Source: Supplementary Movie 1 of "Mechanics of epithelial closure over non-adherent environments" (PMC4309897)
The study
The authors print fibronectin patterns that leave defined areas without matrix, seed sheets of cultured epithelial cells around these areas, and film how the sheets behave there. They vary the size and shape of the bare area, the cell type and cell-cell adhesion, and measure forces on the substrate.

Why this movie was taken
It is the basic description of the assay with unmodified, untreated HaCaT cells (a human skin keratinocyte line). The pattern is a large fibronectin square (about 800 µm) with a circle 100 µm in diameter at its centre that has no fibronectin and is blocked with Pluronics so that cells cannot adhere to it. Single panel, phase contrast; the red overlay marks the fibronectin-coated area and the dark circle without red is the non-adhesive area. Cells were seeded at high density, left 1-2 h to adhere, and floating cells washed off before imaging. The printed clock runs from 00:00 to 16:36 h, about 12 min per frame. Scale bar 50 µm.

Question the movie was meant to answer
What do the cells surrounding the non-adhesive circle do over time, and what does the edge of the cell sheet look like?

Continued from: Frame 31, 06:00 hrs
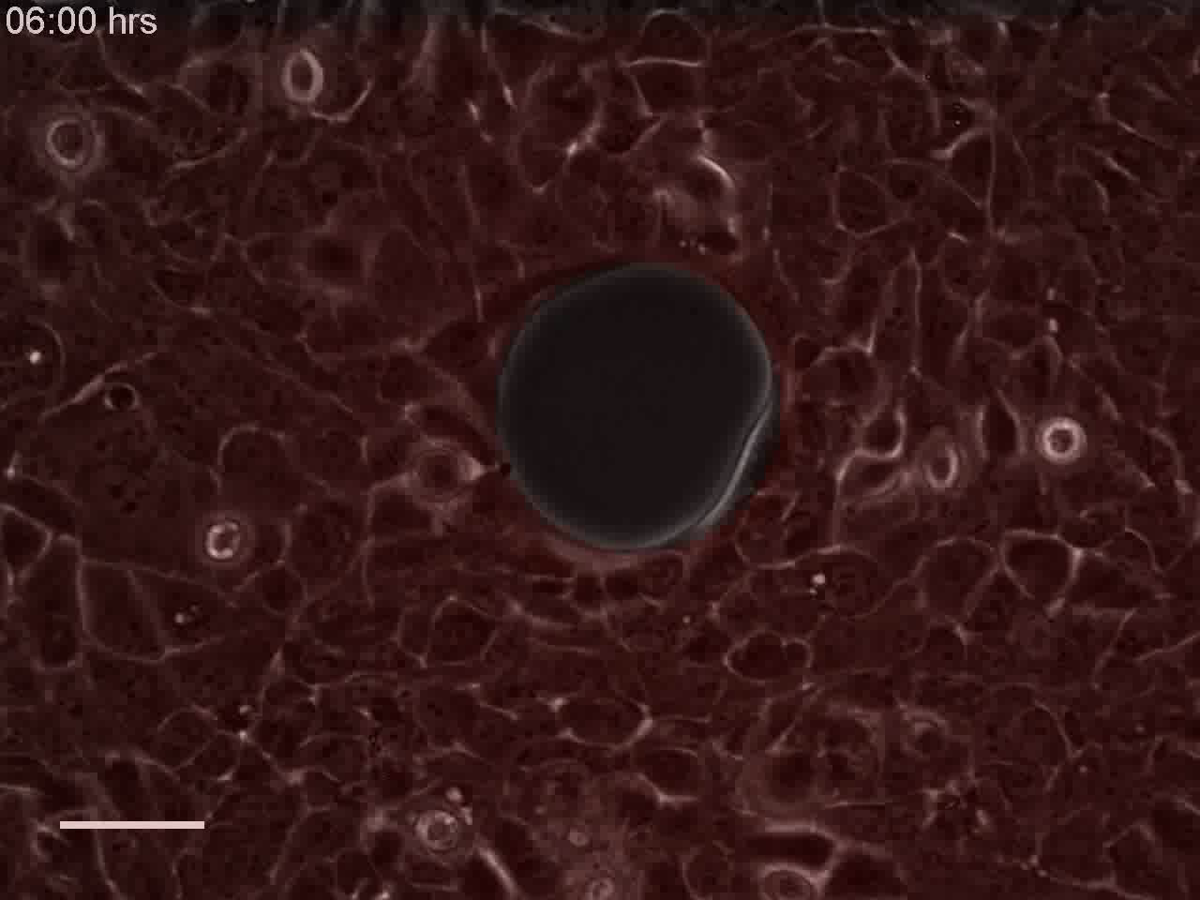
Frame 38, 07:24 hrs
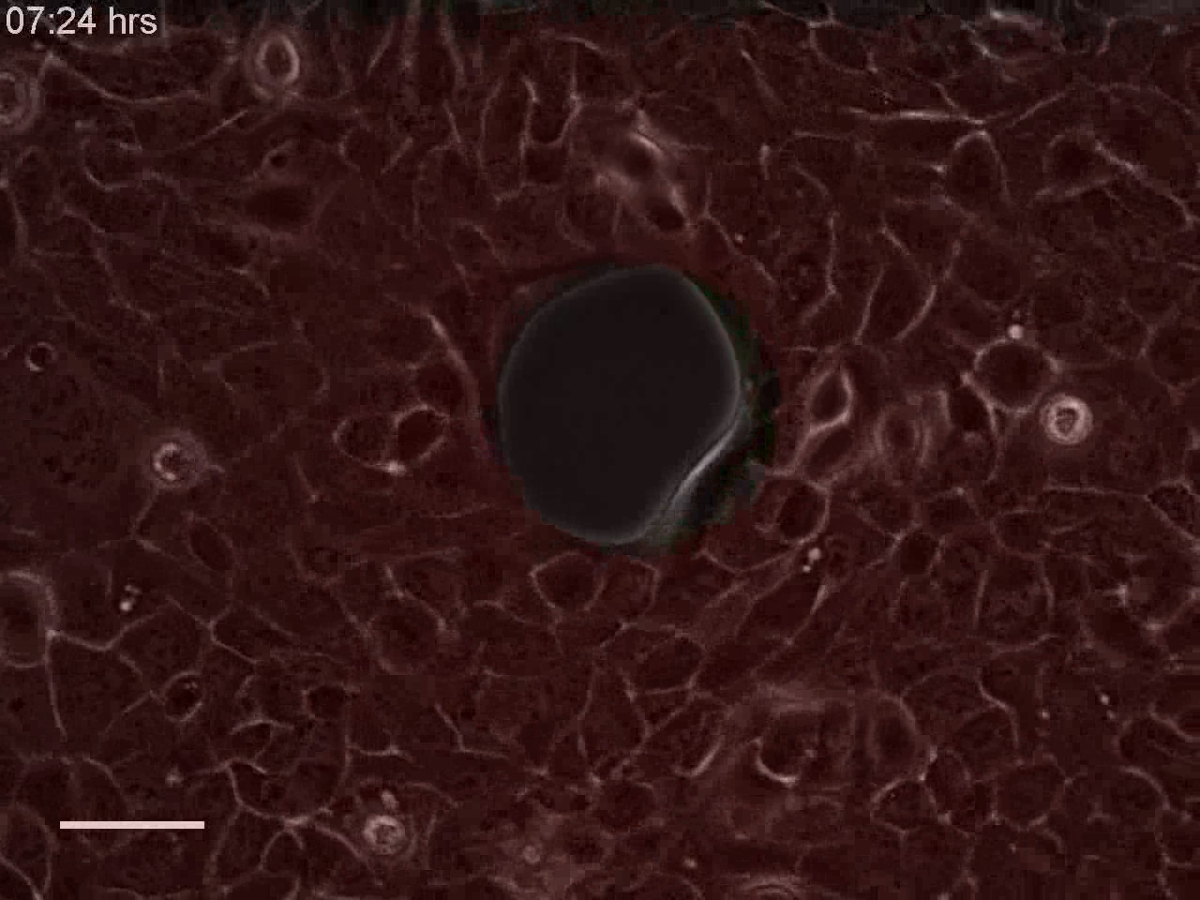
The sheet now has its first broad hold over the bare surface: keratinocytes along the whole right side of the rim hang over ground they cannot grip. At 06:24 the right edge lay about 6 µm inside the printed line and the lower-right span 11 µm inside. The right edge then sped up, reaching about 11 µm by 06:48 and 14 µm by 07:12, and paused, while the lower-right margin lies about 23 µm inside at 07:24. About three quarters of the circle is still open. The advanced edge is two smooth segments meeting at a shallow corner. The lower one bulged slightly at 07:00–07:12 and has straightened since, consistent with edge tension between better-anchored points, probably actomyosin coupled through cadherins.

Neighbouring cells just right of the rim moved 10-20 µm toward the circle, while a round cell farther out barely shifted. Pushing from behind, or pulling by the edge, could both contribute. Cells left of the circle keep streaming away, yet that rim holds on the boundary.

The rounded cell beside the left rim is now two adjoining polygonal cells, supporting mitosis.

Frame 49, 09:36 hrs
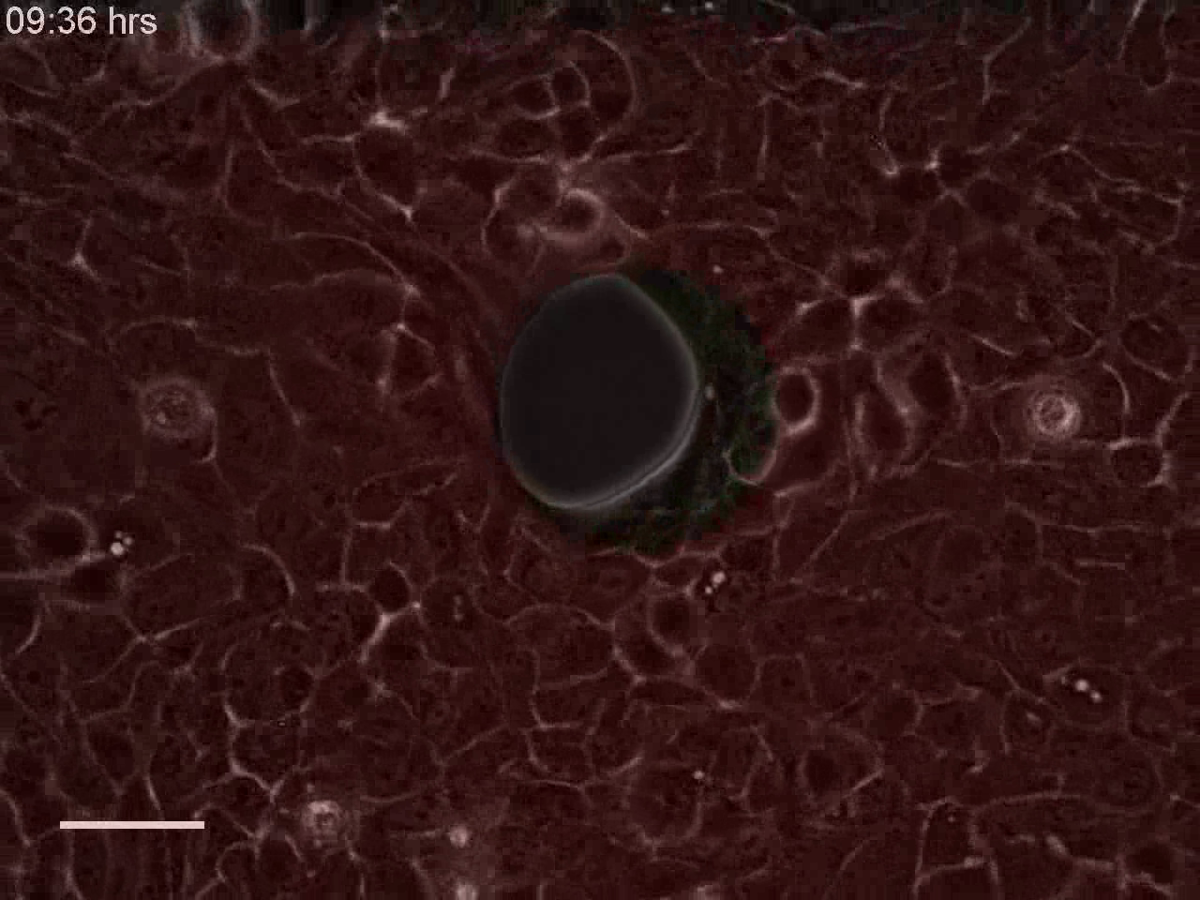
The keratinocytes are now extending a suspended sheet over the bare circle, and the opening is closing from one side. The right edge creeps inward fairly steadily, about 15 µm in two hours, to roughly 29 µm inside the printed line. The lower edge follows later, mostly after 08:48, while the left rim stays pinned to fibronectin. The opening shrinks from about three quarters of the circle to about half.

The shallow corner between the two earlier segments rounds off by 08:24, and the advancing edge becomes one smooth margin without visible lamellipodia. That is what tension shared across several cells should do, probably through junction-linked actomyosin, although crawling on matrix the cells secrete is not excluded.

A cell just right of the circle moves about 11 µm toward it, so the sheet behind is feeding the bridge. Below the circle, granules riding on the layer travel over 30 µm leftward, suggesting tangential flow as well.

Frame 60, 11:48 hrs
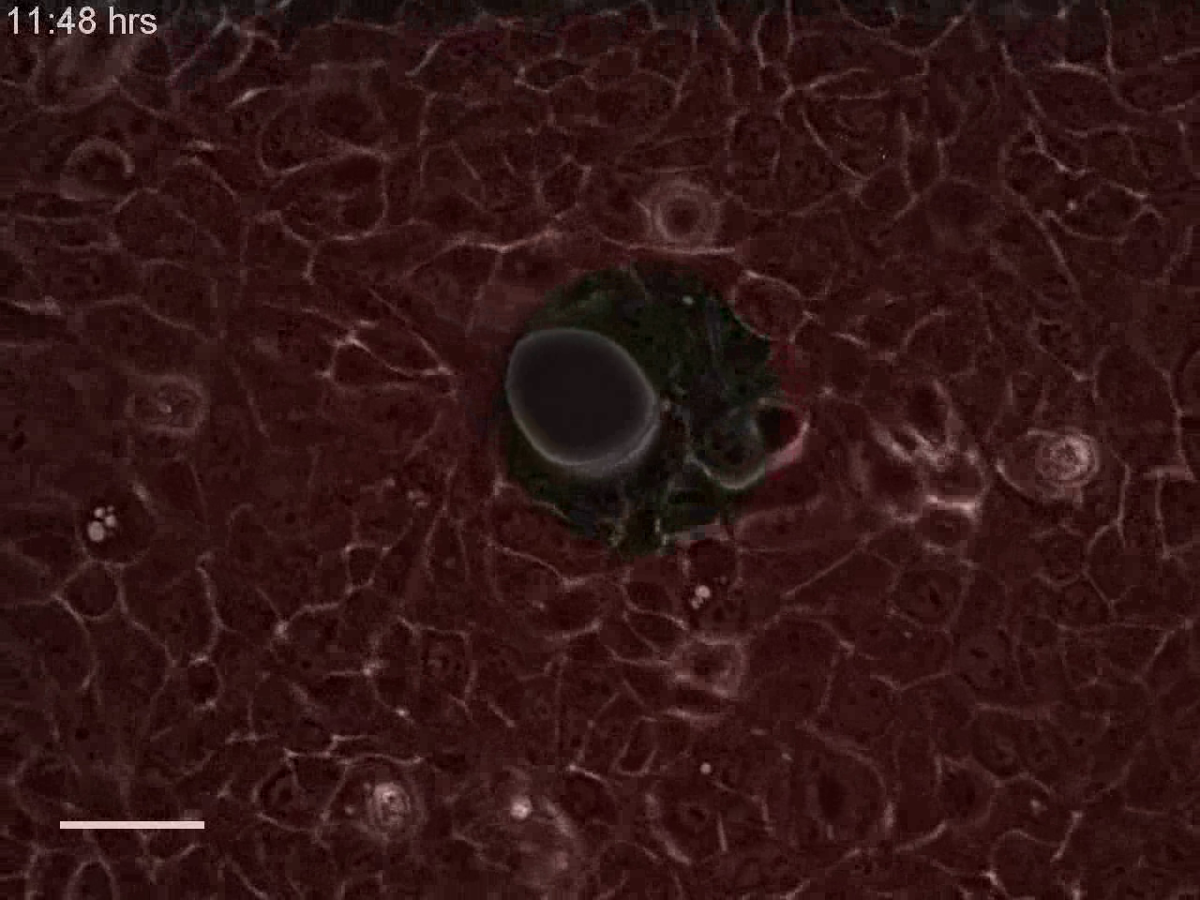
The suspended sheet is now closing over most of the bare circle, as one edge stretch after another comes off the fibronectin boundary. The opening falls from about half of the circle to a little under a quarter. The upper edge lets go early and retreats nearly 20 µm, mostly by 11:00. The right edge gains about 15 µm, mainly before 10:48, and the lower edge advances mostly after 11:00. Only the left stays near the boundary.

The margin stays smooth throughout and becomes a compact oval without visible lamellipodia. This strengthens the case for tension along a multicellular edge, probably from actomyosin, though phase contrast cannot show a cable. A granule behind the right edge travels with it by about 15 µm, so cell bodies are being carried inward along with the margin. Cell outlines within the bridge also suggest several joined cells.

Farther right, a round cell moves mainly along the rim, so broad inward flow is less convincing as the driver. Pulling by the edge, with help from nearby cells, fits better.

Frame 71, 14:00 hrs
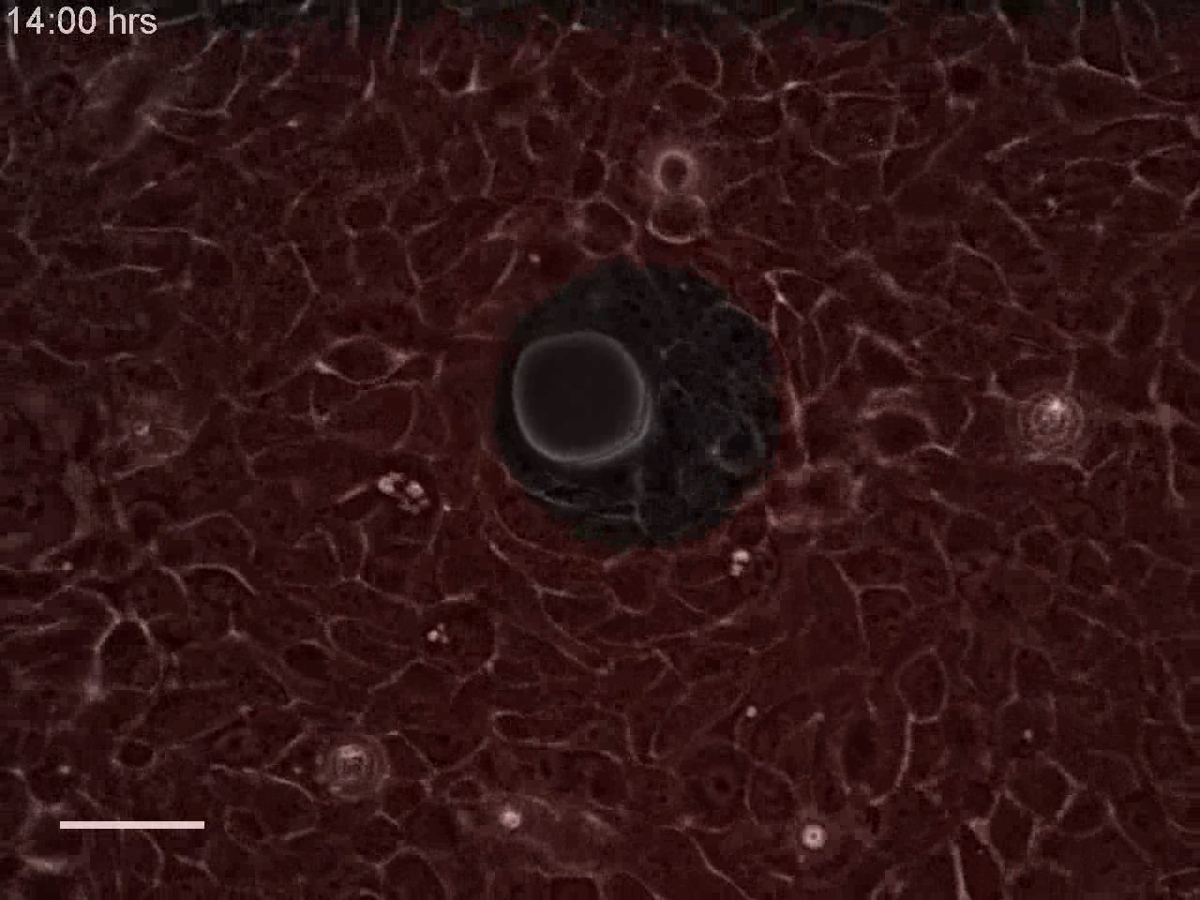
The suspended keratinocyte sheet stalls for almost two hours, and briefly loses ground, before tightening again, so closure is intermittent. The opening holds near 22% of the circle until 12:24, reopens to about 25% by 12:48 as its right and lower edges slip back about 3 µm, and regains its earlier size only by 13:48. By 14:00 it is a fifth. It also rounds from a tilted oval towards a near-circle, as expected if actomyosin tension shared around the margin shortens the perimeter. The pause is probably a balance between edge tension and cells behind it that are stretched, yet still anchored to fibronectin.

The bridge stays alive while unsupported. A cell near its lower-right rim rounds by 12:00-12:12 and is flat again by 12:48, perhaps after division, though no daughter pair can be resolved. The slip coincides with its flattening, so a cell changing shape inside the bridge may briefly slacken the edge, but one coincidence does not show cause. Another rounded cell beside the rim fades by 14:00, probably flattening.

Below and left of the opening, cell borders lie parallel to the rim, consistent with stretching along the edge. A round cell above moves about 16 µm away while granules below approach the rim, so surrounding cells still do not converge uniformly on the opening.

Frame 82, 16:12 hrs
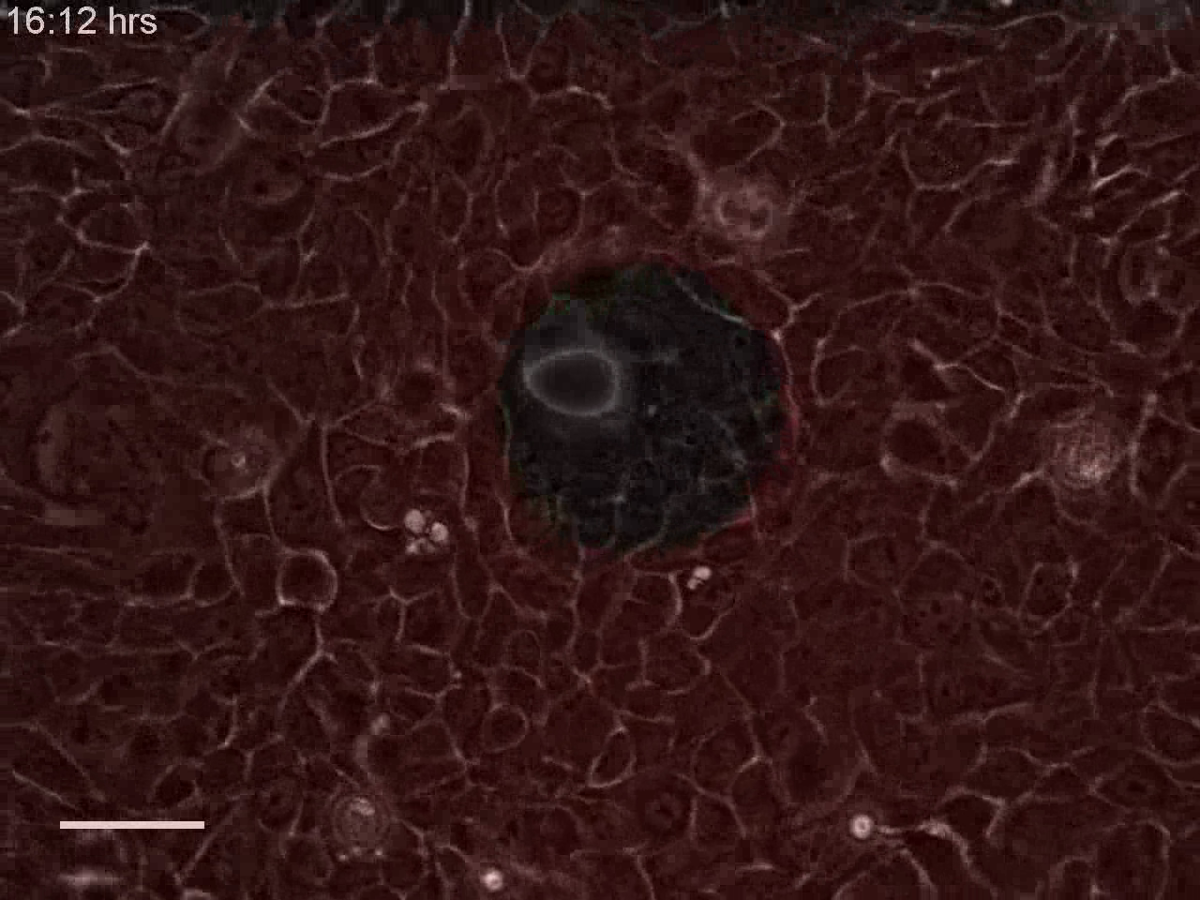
The suspended keratinocyte sheet resumes closing, and the opening falls from about a fifth of the circle to less than a tenth. The lower edge gains most, roughly 15 µm, and the right about 10 µm, while the left creeps to about 12 µm inside the fibronectin boundary. The margin remains smooth and multicellular, which fits shared actomyosin tension, though no cable can be seen.

Closure slows from 14:36, and a cell in the bridge's upper edge becomes sharply outlined by 15:24. By 15:36 the opening has widened from about 12% to 14% of the circle, as its right corner recoils about 5 µm. By 15:48 the cell has rounded up and bulges into the opening, making it kidney-shaped; by 16:12 its outline is lost, and the opening is a smaller, smooth oval. Mitotic rounding and respreading is likely, but no daughter pair is resolved. The edge loses ground for a few minutes without tearing, and respreading could have helped the final step.

The flow left of the circle has reversed: cells that had streamed away now move toward the opening, about 10 µm near the rim and 20-35 µm farther out, so the sheet now feeds its slowest side. Cells below slide along the rim, and those once drawn out there are now more compact and polygonal.

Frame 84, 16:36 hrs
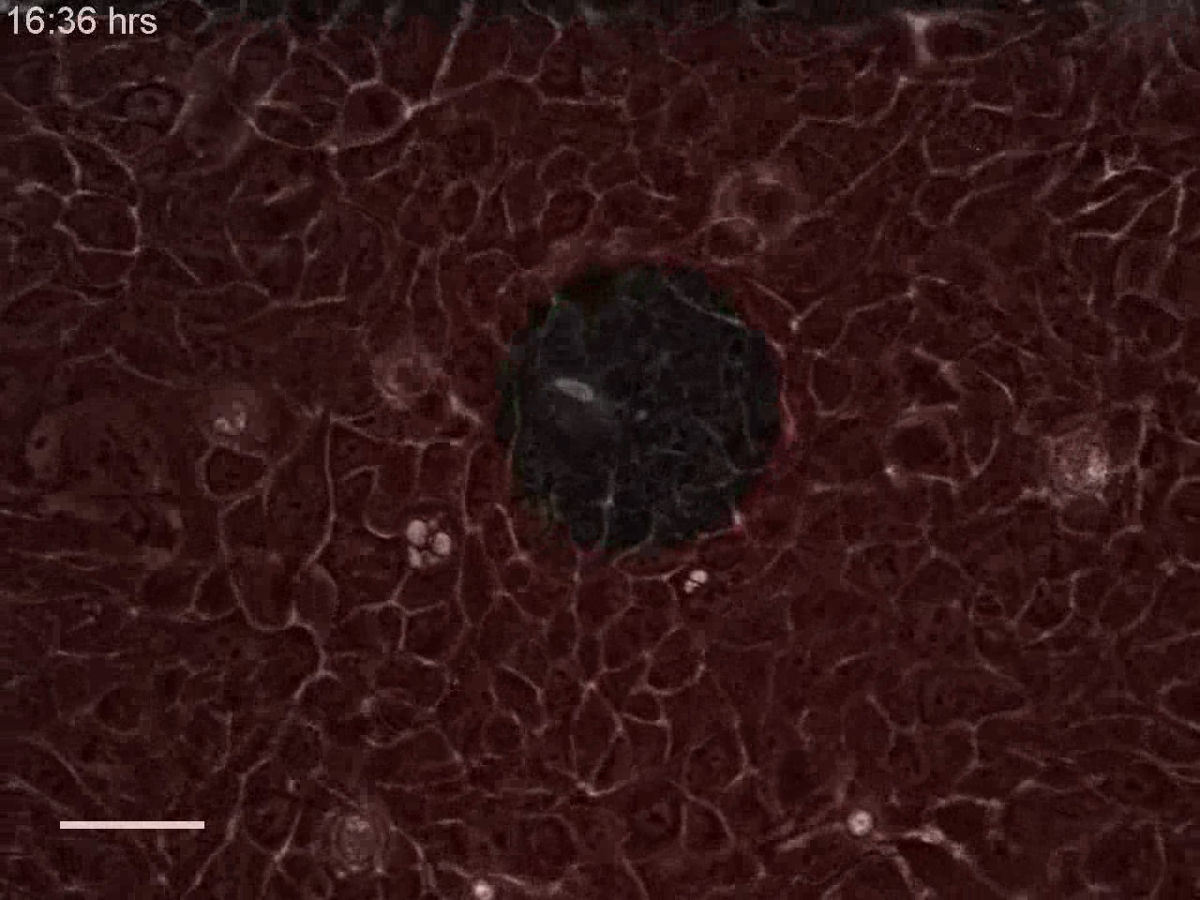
The suspended keratinocyte sheet is in its final phase of closure, with the fastest edge of the movie and little of the bare circle still uncovered. The opening falls from about 30 by 23 µm to roughly 21 by 11 µm by 16:24, then to a bright slit about 14 by 6 µm, near 1% of the circle. The left edge, slowest until now, advances about 10 µm, the upper edge about 12 µm, the right about 8 µm and the lower about 6 µm.

Speeding up as the hole shrinks is expected of a contractile ring, whose inward pull grows with curvature; in other epithelia, more strongly concave gap edges do move faster (PMC4510701). Respreading of the recently rounded edge cell may help too. Cells and granules just outside the circle barely move, so inflow is unlikely to drive this step.

The slit suggests that opposing edges are meeting along a line, where cadherin junctions could seal them. Complete sealing is not shown. Cell borders across the circle confirm a multicellular bridge; phase contrast leaves the actomyosin ring inferred.

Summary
HaCaT keratinocytes grip fibronectin through integrins and pull on one another through junctions, so the sheet can cross ground that its cells cannot hold individually. Until about 05:12 the cells spread, divided and packed into a polygonal layer, while the edge stayed near the matrix boundary. Short straight spans and bulges formed there and relaxed. From 05:12 to 06:00 a lower-right span moved steadily inside the boundary, and by 07:24 the whole right side overhung the circle. The lower and upper edges followed, leaving the opening at about half of the circle by 09:36 and under a quarter by 11:48. Closure then stalled, and the opening widened again by 12:48 and by 15:36 between periods of shrinkage. It was below a tenth at 16:12 and a slit near 1% at 16:36. The left edge lagged throughout, only about 12 µm inside the boundary until the last 24 minutes.

A smooth, rounding margin fits shared actomyosin tension, with neighbours feeding the bridge. Calling the sheet suspended is also an inference: phase contrast shows neither its height nor the actin.

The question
The surrounding cells first stop at the non-adhesive circle, then cover it almost completely as a connected sheet. The early edge follows the printed circle, with brief local chords (00:00, 01:36, 03:36). Advance begins on one side (07:24), and the later opening has a smooth, multicellular margin without visible lamellipodia or single cells leading. Cell borders fill nearly the whole circle at 16:36.

The movie answers clearly what the cells do and how the edge looks at this resolution, although final sealing is not shown. It answers the mechanism only partly: a contractile cable is likely, but crawling on secreted matrix and pushing from behind are not excluded. Other movies of this study support tension: the edge of a partly closed gap springs back within seconds when cut by laser, and lifeact-GFP cells show a thin actin line along the smooth margin.

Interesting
First, bridging starts only after five to six hours and from one side, while the left rim lags. The sheet streams leftward past the circle at first, but cells on the left turn back toward the opening between 14:00 and 16:12. Junction maturation, crowding or this flow might set when and where the edge releases. Delay and asymmetry are certain for this circle; their cause is not. A sheet in thymidine, which inhibits division, also closes from one side, so division is probably not required. Repeating many circles at different densities with flow tracked would test the rest.

Second, closure stalls from about 12:00 to 13:36, yet the edge is fastest in the last 24 minutes. Rising curvature could help a contractile ring overcome anchored cells, though matrix secretion could also end the stall. I am moderately confident in a force balance. Live myosin and fibronectin imaging and blebbistatin at each stage would separate these.

Third, both reopenings coincide with a cell changing shape in the bridge: one rounds at 12:00 and flattens by 12:48, the other is sharply outlined at 15:24, round at 15:48 and flat by 16:12. Mitosis may briefly slacken the edge without tearing it, but no daughters were resolved and two coincidences are few. Histone and E-cadherin reporters would show division and junction continuity.

